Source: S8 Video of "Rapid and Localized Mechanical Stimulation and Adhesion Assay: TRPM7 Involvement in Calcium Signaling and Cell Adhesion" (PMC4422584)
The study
The authors built a device that vibrates a glass probe against a soft gel next to a cell, and used it with an adhesion assay to study calcium signalling, substrate adhesion and the ion channel TRPM7 in human umbilical vein endothelial cells (HUVECs).

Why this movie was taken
It is the example for cells electroporated with siRNA against TRPM7; a companion movie shows non-targeting siRNA. The cell sits on a polyacrylamide gel (about 20 kPa) and expresses a Cameleon FRET calcium sensor (ECFP/YPet). The colour map shows the YPet/ECFP emission ratio, which reports intracellular calcium: cold colours low, hot colours presumably high. Brightness probably follows sensor fluorescence intensity (not stated). Single panel, 40x objective. The probe (tip about 35 µm) is placed about 6 µm from the cell edge, vibrates briefly at about 207 Hz, and is lifted; it is not visible in this channel. Imaging is paused while it is placed. Frames are generally 30 s apart before stimulation and down to 5 s apart afterwards; no clock is printed and the stimulation frame is not marked. Scale bar 25 µm.

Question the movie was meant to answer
Does the calcium signal in a TRPM7 siRNA-treated cell change after local mechanical stimulation, and if so where, when and how much?

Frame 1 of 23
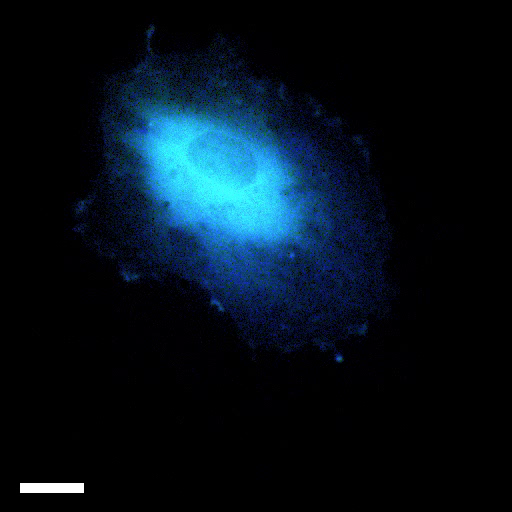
A single endothelial cell has spread to about 150 µm across on the soft gel, and it appears to be at calcium rest. The Cameleon ratio stays in the cold part of the scale from the perinuclear cytoplasm to the margin, with no hot patch at any edge. It is somewhat less cold over the cell body than in the lamella; this may be a real resting difference, or simply background weighing more where the cell is thin. The strong perinuclear signal probably reflects thicker cytoplasm, which holds more sensor. The oval nucleus is dimmer, as expected if it contains less sensor, and the thin lamella is faint enough for its ratio to be speckled by noise. Small bright tufts and one thin process at the margin are probably ruffles or folded membrane and a retraction fibre.

In resting endothelial cells generally, plasma-membrane and ER pumps hold cytosolic calcium near 100 nM, against millimolar levels outside and large ER stores. Stretch-sensitive channels can admit calcium, and IP3 receptors can amplify that entry by releasing stores. When calcium binds calmodulin in Cameleon, the sensor folds, FRET rises and the YPet/ECFP ratio increases.

The probe will strain the gel beside the cell, pulling on it through its adhesions. TRPM7, a calcium- and magnesium-permeable channel fused to a kinase, is a candidate transducer. The siRNA should reduce it, though this frame cannot show by how much, so any response would have to come from residual TRPM7 or from other pathways.

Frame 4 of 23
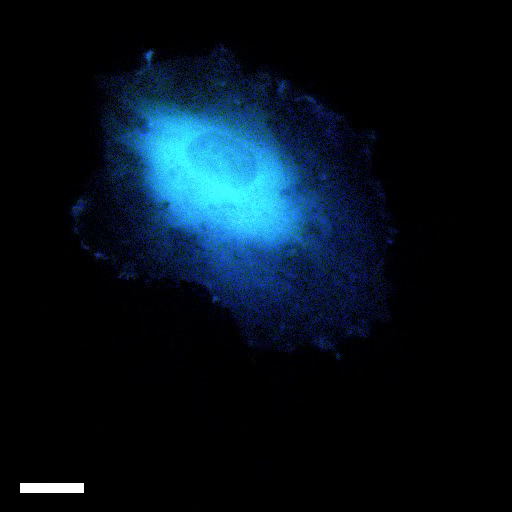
The cell holds its calcium at rest while its margin stays active. The Cameleon ratio remains cold from perinuclear cytoplasm to lamella, with no local rise or wave between frames, so calcium entry and release are probably still balanced by the pumps. If this is the pre-stimulus period, it spans about 90 s and gives a steady baseline, though slow sampling could miss brief or very small transients, especially in the noisy lamella.

The thin process at the margin nearest the nucleus shortens by roughly 10 µm, fastest at first, leaving a compact, brighter tip. It is probably a retraction fibre or filopodium being drawn in by membrane tension and actin flow after losing its hold on the gel. Elsewhere, tufts appear, move and fade while the outline barely changes, which supports their being ruffles driven by actin turnover. This remodelling needs no global calcium rise, and without the companion cell it cannot be tied to TRPM7 loss.

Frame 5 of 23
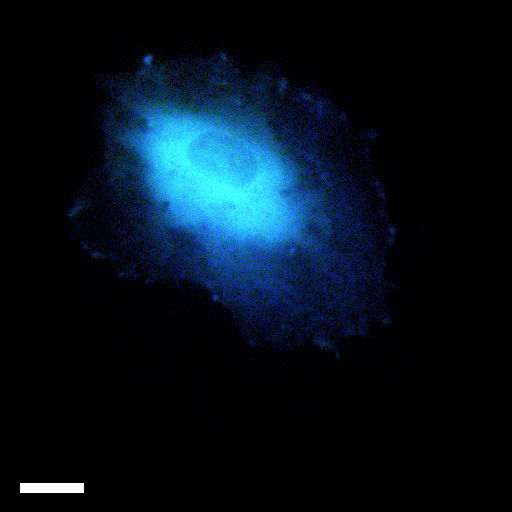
The cell is still at calcium rest. The Cameleon ratio stays cold in the perinuclear cytoplasm, nucleus and lamella, and no edge turns hot, so there is no sign of local entry or of a wave spreading inward. If the probe has already acted in this interval, any response was too small, too local or too brief to be caught here. If it has not, this frame simply extends the baseline, so it says nothing yet about TRPM7.

The margin keeps remodelling. The retracting process draws in by less than 1 µm more and rounds into a compact knob, so its recoil is nearly spent. A tuft on the margin left of the nucleus lengthens into a streak and that edge moves out by about 1 µm, while others along the edge shrink or change shape, as expected of ruffles that turn over within tens of seconds. The outline holds, so most adhesions to the gel are probably intact.

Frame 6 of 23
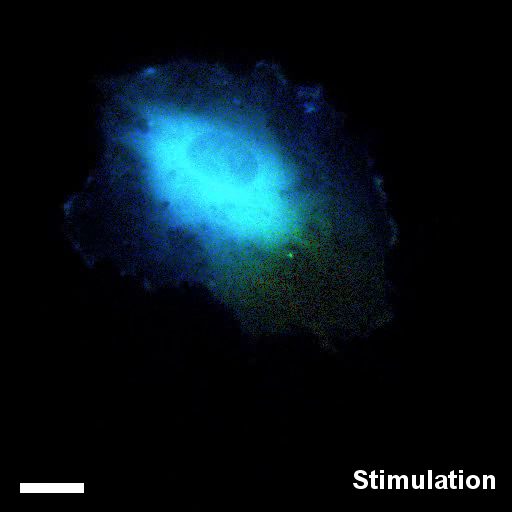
The cell now responds to the stimulus with a regional calcium rise, despite TRPM7 siRNA. The label marks stimulation here, so the earlier frames were indeed baseline. The Cameleon ratio warms clearly across about a quarter of the cell, in the lower-right lamella and the facing border of the perinuclear cytoplasm. It falls off steeply inward and is barely raised 45–60 µm from the warmest area, while the nucleus shifts only slightly and the opposite lamella stays cold. A small sensor-rich spot in this sector also warms, arguing against noise alone. Sensor brightness there drops by about half as the ratio rises, which fits donor quenching in part but may also reflect how the map is drawn, and it makes the peak unreliable.

The probe probably strained this side through gel and adhesions, opening stretch-sensitive channels. In earlier HUVEC work with a similar device, removing external calcium abolished most responses (PMC3203865). Residual TRPM7, other channels, store release or slight membrane damage could contribute here. One frame cannot show where the rise began.

The lower margin of this sector draws back about 3–4 µm, perhaps through strain or contraction. Ruffles are rearranged even on the far edge, so some remodelling may simply reflect the imaging pause.

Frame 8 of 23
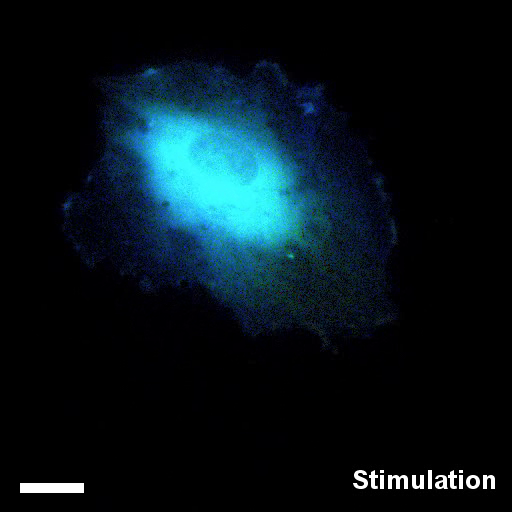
The cell is already clearing calcium from the stimulated side while a weaker rise appears deeper inside. The Cameleon ratio in the lower-right lamella falls step by step from its warmest values, and the sensor-rich spot there cools too, which supports a real decline. Over the same interval, roughly 10 s if sampling is at 5 s, the perinuclear cytoplasm, nucleus and upper-left lamella shift slightly warmer, so the gradient across the cell flattens.

Plasma-membrane and ER pumps, along with dilution into the cell body, probably account for the local fall once entry slows. Buffered calcium diffuses only a few tens of micrometres in 10 s, so the faint far-side rise, some 100 µm away, may need weak store release or entry elsewhere. No strong regenerative wave is seen.

The early recovery argues against a large, lasting membrane tear, and the nearly fixed outline against major detachment. How TRPM7 loss shapes this response needs the control cell.

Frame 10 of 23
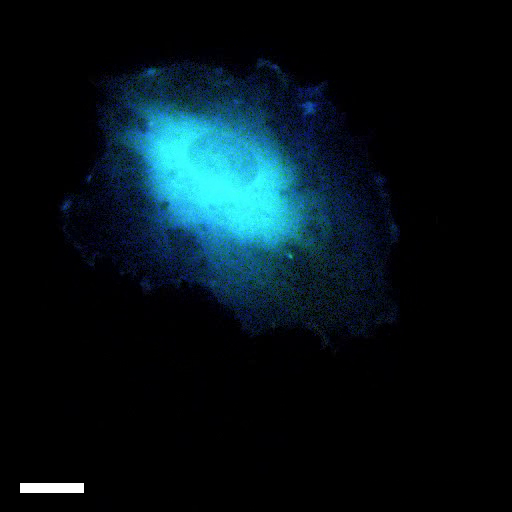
The cell's calcium clearance slows, leaving a rise that is shallower and more widespread. The Cameleon ratio in the core of the stimulated lower-right lamella barely changes at first, then drops a little, still holding roughly 40% of its earlier colour shift, while the outermost lamella cools more clearly. Entry has probably fallen, but a small remaining leak, or calcium returning from buffers and perhaps mitochondria, may now nearly match what plasma-membrane and ER pumps remove.

The weak signal deeper in the cell does not grow into a wave, but it does not clear either. The nucleus and perinuclear cytoplasm hold their slight warmth, and the part of the cell body farthest from the stimulus creeps up slightly further. Nuclear calcium usually follows the cytosol through nuclear pores, so it needs no separate source. Spread from the stimulated side, or a small non-amplifying IP3-driven release, could sustain this low plateau.

Ruffles shift slightly while the outline holds, so there is no sign of contraction or adhesion loss following the peak. The response remains strongest on one side, despite TRPM7 siRNA.

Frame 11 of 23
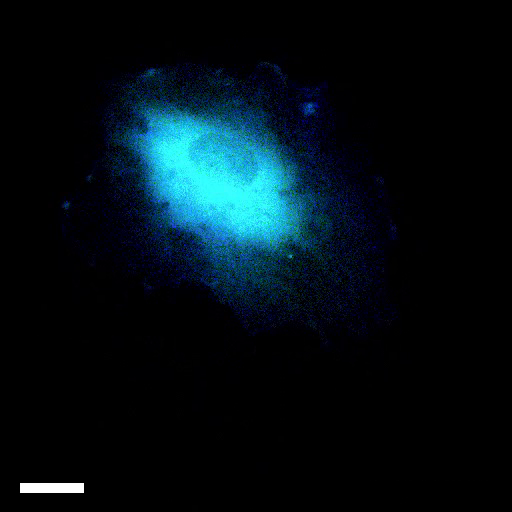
The cell shows no new calcium event here and is probably still finishing its recovery. The sensor-rich spot on the stimulated side shifts slightly back toward the cold end, in line with pumps clearing what remains. The lamella around it stays faintly warmer than the left and far-right lamella, so a small residue may persist. The perinuclear cytoplasm and nucleus keep a cold ratio with no second rise, giving no hint of delayed store release or an oscillation.

The thin lamella seems to vanish, but the cell has probably not retracted. Marginal ruffles sit almost where they were, and sensor signal drops across the whole cell at once while the ratio grows grainier, which suggests fewer collected photons, perhaps from an illumination, exposure or focus change. Real sensor loss through a torn membrane is unlikely, because the bright perinuclear pool remains. Small calcium differences in the lamella are now harder to trust.

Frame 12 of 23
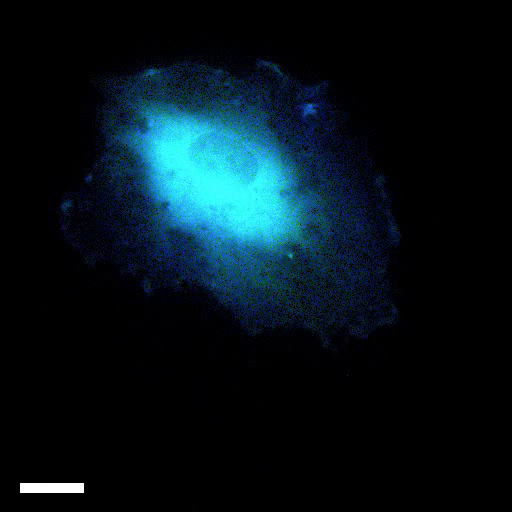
The cell is still spread and intact, and its calcium is only part-way back to rest. The thin lamella reappears out to its earlier margin as sensor signal recovers across the whole cell, nucleus included, far too quickly for respreading or new sensor synthesis. This supports the earlier reading that frame 11's dimming came from imaging, not from retraction or sensor leaking through a torn membrane.

With signal restored, the Cameleon ratio between the cell body and the stimulated margin proves to be still warm, by about 30% of its first shift on the colour scale, and the cell-body border facing it has recovered only about half-way. The sensor-rich spot there is cooler than in frame 10 but also above rest. The perinuclear cytoplasm and nucleus stay in the cold range yet keep their small rise. Pumps have therefore removed most of the local load but not the last, slow part, with no sign of a second release.

Ruffles persist at the margin with small changes in shape, so actin turnover probably continues while adhesions hold. The one-sided response still cannot be attributed to TRPM7 loss without the control.

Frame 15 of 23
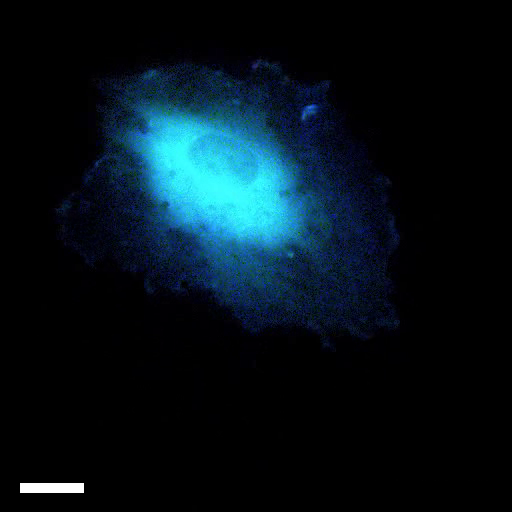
The cell clears more of the calcium on its stimulated side, while the deeper cytoplasm lags. The warmth between the cell body and the stimulated margin fades slowly at first, then more in the last step, leaving roughly 15% of the original colour shift in the Cameleon ratio; the sensor-rich spot cools with it. The perinuclear cytoplasm and nucleus stay in the cold range but keep most of their slight rise. Pumps are therefore probably still ahead of leak on the stimulated side, while a low, cell-wide excess persists, perhaps fed by buffers, mitochondria or weak entry. There is no sign of an oscillation or of a second release.

The margin changes little at first, then visibly in the last step. The ruffle on the upper-right lamella reshapes into a curved fold, the one at the top breaks up, and the left edge advances by about 2 µm. Actin assembly is probably pushing the membrane out there, away from the stimulated side. The apparent burst may simply reflect a longer sampling interval. Calcium is only slightly above rest, so this remodelling needs no large global rise, and the steady overall outline argues against lasting damage or detachment.

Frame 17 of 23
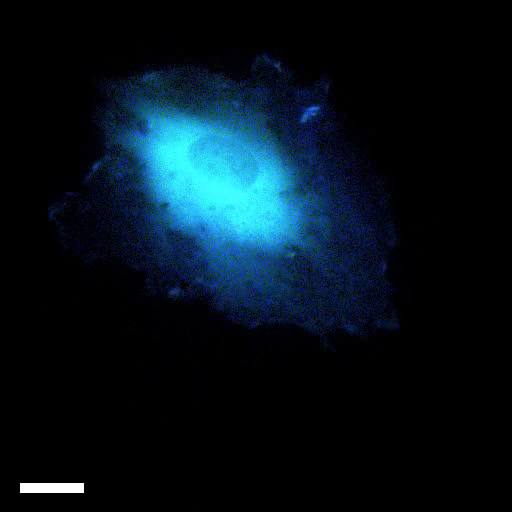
The cell comes close to calcium rest, and its deeper cytoplasm now begins to recover too. Over these two steps the Cameleon ratio drops further between the cell body and the stimulated margin, to about 10% of its original colour shift, which is hard to see against the surrounding lamella. The right-hand lamella cools a little, and the perinuclear cytoplasm and nucleus start back from their slight plateau, though still a little above rest. Pumps are therefore probably lowering a small cell-wide excess. Bleaching or baseline drift could also shift the ratio, but brightness does not fall. There is no second release.

The cell keeps extending its margin unevenly. The left edge advances by about 2 µm, mostly in the first step, and the top ruffle pushes out by about 2 µm, mainly in the second. Branched actin is probably assembling locally at each site. Tufts along the right edge fade, while the upper-right fold persists and a lower-left ruffle brightens. With calcium near rest, local Rac-type signalling may drive this turnover, but it cannot be tied to the stimulus or to TRPM7 loss.

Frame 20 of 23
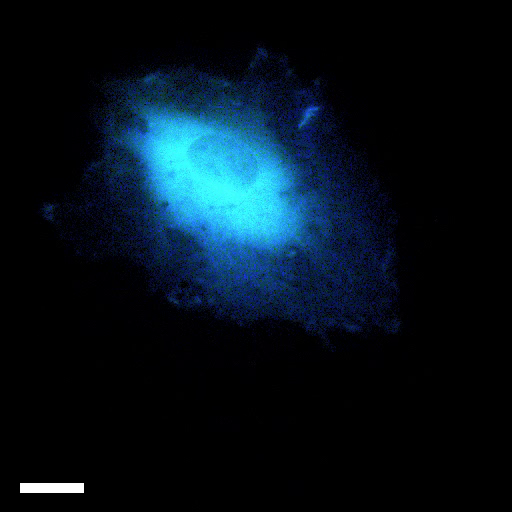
The cell continues its slow return to calcium rest while actin keeps reshaping its edge. The Cameleon ratio drifts colder together in the formerly stimulated lamella, the border of the cell body, the perinuclear cytoplasm and the nucleus, approaching the pre-stimulus values with no second rise. Sensor signal does not dim overall, so this is probably the last calcium clearance rather than bleaching, though YPet bleaching alone could add to it.

The left tip advances about 3–4 µm more and condenses into a compact tuft, while the top ruffle narrows into a point and extends 2–3 µm. Actin is probably still pushing at these sites as neighbouring membrane stalls. The upper-right fold straightens stepwise into a thin ridge, and the streak along the left margin fades. The lower-left ruffle breaks into small spots as the edge there advances, leaving a small sensor-free gap well inside the margin. The gap was already present near this edge in earlier frames, so it is probably a hole or an uncovered patch that the lamella has grown around, rather than a newly formed macropinosome. Adhesions probably still hold, as most of the outline barely moves.

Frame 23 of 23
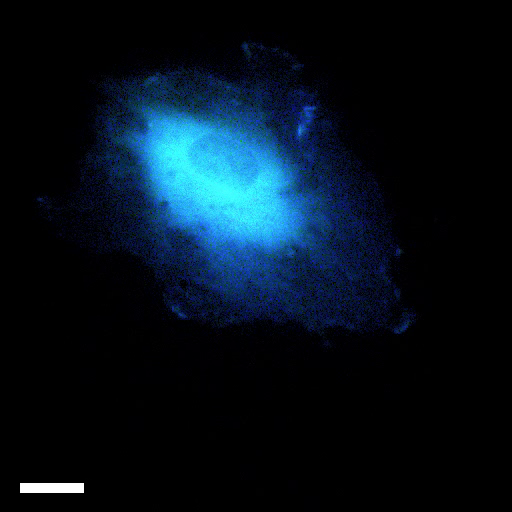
The cell ends the movie at calcium rest but still reshaping its edge. The Cameleon ratio in the nucleus, perinuclear cytoplasm and stimulated sector is now back at, or within a hair of, its pre-stimulus value, with no rebound. The lamella has not dimmed, and most of the cell settles at its old baseline rather than drifting past it, which favours final calcium clearance over bleaching, although the top lamella ends marginally colder.

The top ruffle broadens into an arc-shaped front, and the left tip thins as it shifts about 5 µm, mostly along the edge. The lower-right corner, in the stimulated sector, pushes out steadily by about 6 µm, and the lower-left corner by about 2 µm. Actin assembly probably drives these protrusions. The concave margin between the left tip and lower-left ruffle draws in by about 2 µm, perhaps by contraction between adhered corners, so the edge is redistributed rather than simply spreading.

Overall, this TRPM7 siRNA-treated cell gave one mainly local calcium rise, which fell quickly and then cleared slowly from the whole cell, without oscillation or obvious detachment. Residual TRPM7 or other pathways could explain it; whether knockdown weakened it needs the control and many cells.

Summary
In this endothelial cell, a Cameleon sensor reports calcium, which pumps normally keep low against large outside and ER stores. Frames 1–5 (about 2 min if 30 s apart) show a steady resting ratio, with ruffling and a process drawn in at the margin. At frame 6, labelled "Stimulation" (the label stays through frame 8), calcium is raised over about a quarter of the cell, in the lower-right lamella and the facing border of the cell body. The probe probably strained this side through gel and adhesions, opening stretch-sensitive channels, perhaps with some store release. By frame 8 the local rise has lost about half its colour shift, while the nucleus and rest of the cell body have warmed faintly. Clearance then slows: roughly 40% of the local shift remains at frame 10, 30% at frame 12, 15% at frame 15 and 10% at frame 17. The faint rise in the cell body and nucleus holds until about frame 16 and is gone by frame 23. Frame 11's dimming is an imaging effect. The cell stays spread while parts of its edge advance and others withdraw. No clock is printed, so all times are approximate.

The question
Yes, calcium changes after stimulation in this siRNA-treated cell. Where and roughly when are clear; how much is only relative. Frames 1–5 give the baseline; frame 6 shows the rise, strongest in the lower-right lamella, with the nucleus nearly at rest and the opposite lamella cold. Decline is fast to frame 8, then slow, with the whole cell back near baseline only by frames 21–23. The onset and true peak may fall in the imaging pause. Absolute amplitude is uncertain because sensor brightness halves where the ratio rises and no scale values are shown. The companion non-targeting siRNA cell also gives a one-sided rise, over about 15–18% of its area; its shift looks somewhat larger and takes about five frames rather than two to halve. That comparison is one cell against one, and assumes equal colour scales and frame spacing. Knockdown is not shown, so TRPM7's role cannot be judged. In other cells TRPM7 siRNA did reduce force-induced calcium entry (PMC4337650).

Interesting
1. The rise is mainly local. With a similar probe, about 80% of untreated HUVECs responded globally; depleting ER stores or blocking phospholipase C made most responses local (PMC3203865). Entry here may therefore have triggered little IP3 amplification, but the companion cell looks local too, so TRPM7 loss need not be the reason. The local pattern is fairly certain, its cause is not. Test by removing external calcium, emptying stores and comparing many knockdown and control cells.

2. The nucleus and far cytoplasm warm slightly by frames 7–8 and stay so for about ten frames. The shift is small but well above baseline scatter and reverses fully, so it is probably real. Diffusion alone explains such an early far rise poorly; weak store release or distant entry is possible, with slow return from buffers or mitochondria prolonging it. Test with faster imaging, nuclear and mitochondrial sensors, and IP3-receptor block.

3. From frame 6 to 23 the left tip advances roughly 10 µm, while the lower-right corner in the stimulated sector advances about 8–9 µm, mostly after frame 20. The left tip was already moving out before the stimulus, so ordinary wandering is as likely as a polarity response to strain. The movement is clear, the link weak. Test with sham probes, actin and Rac reporters, and calcium chelation.

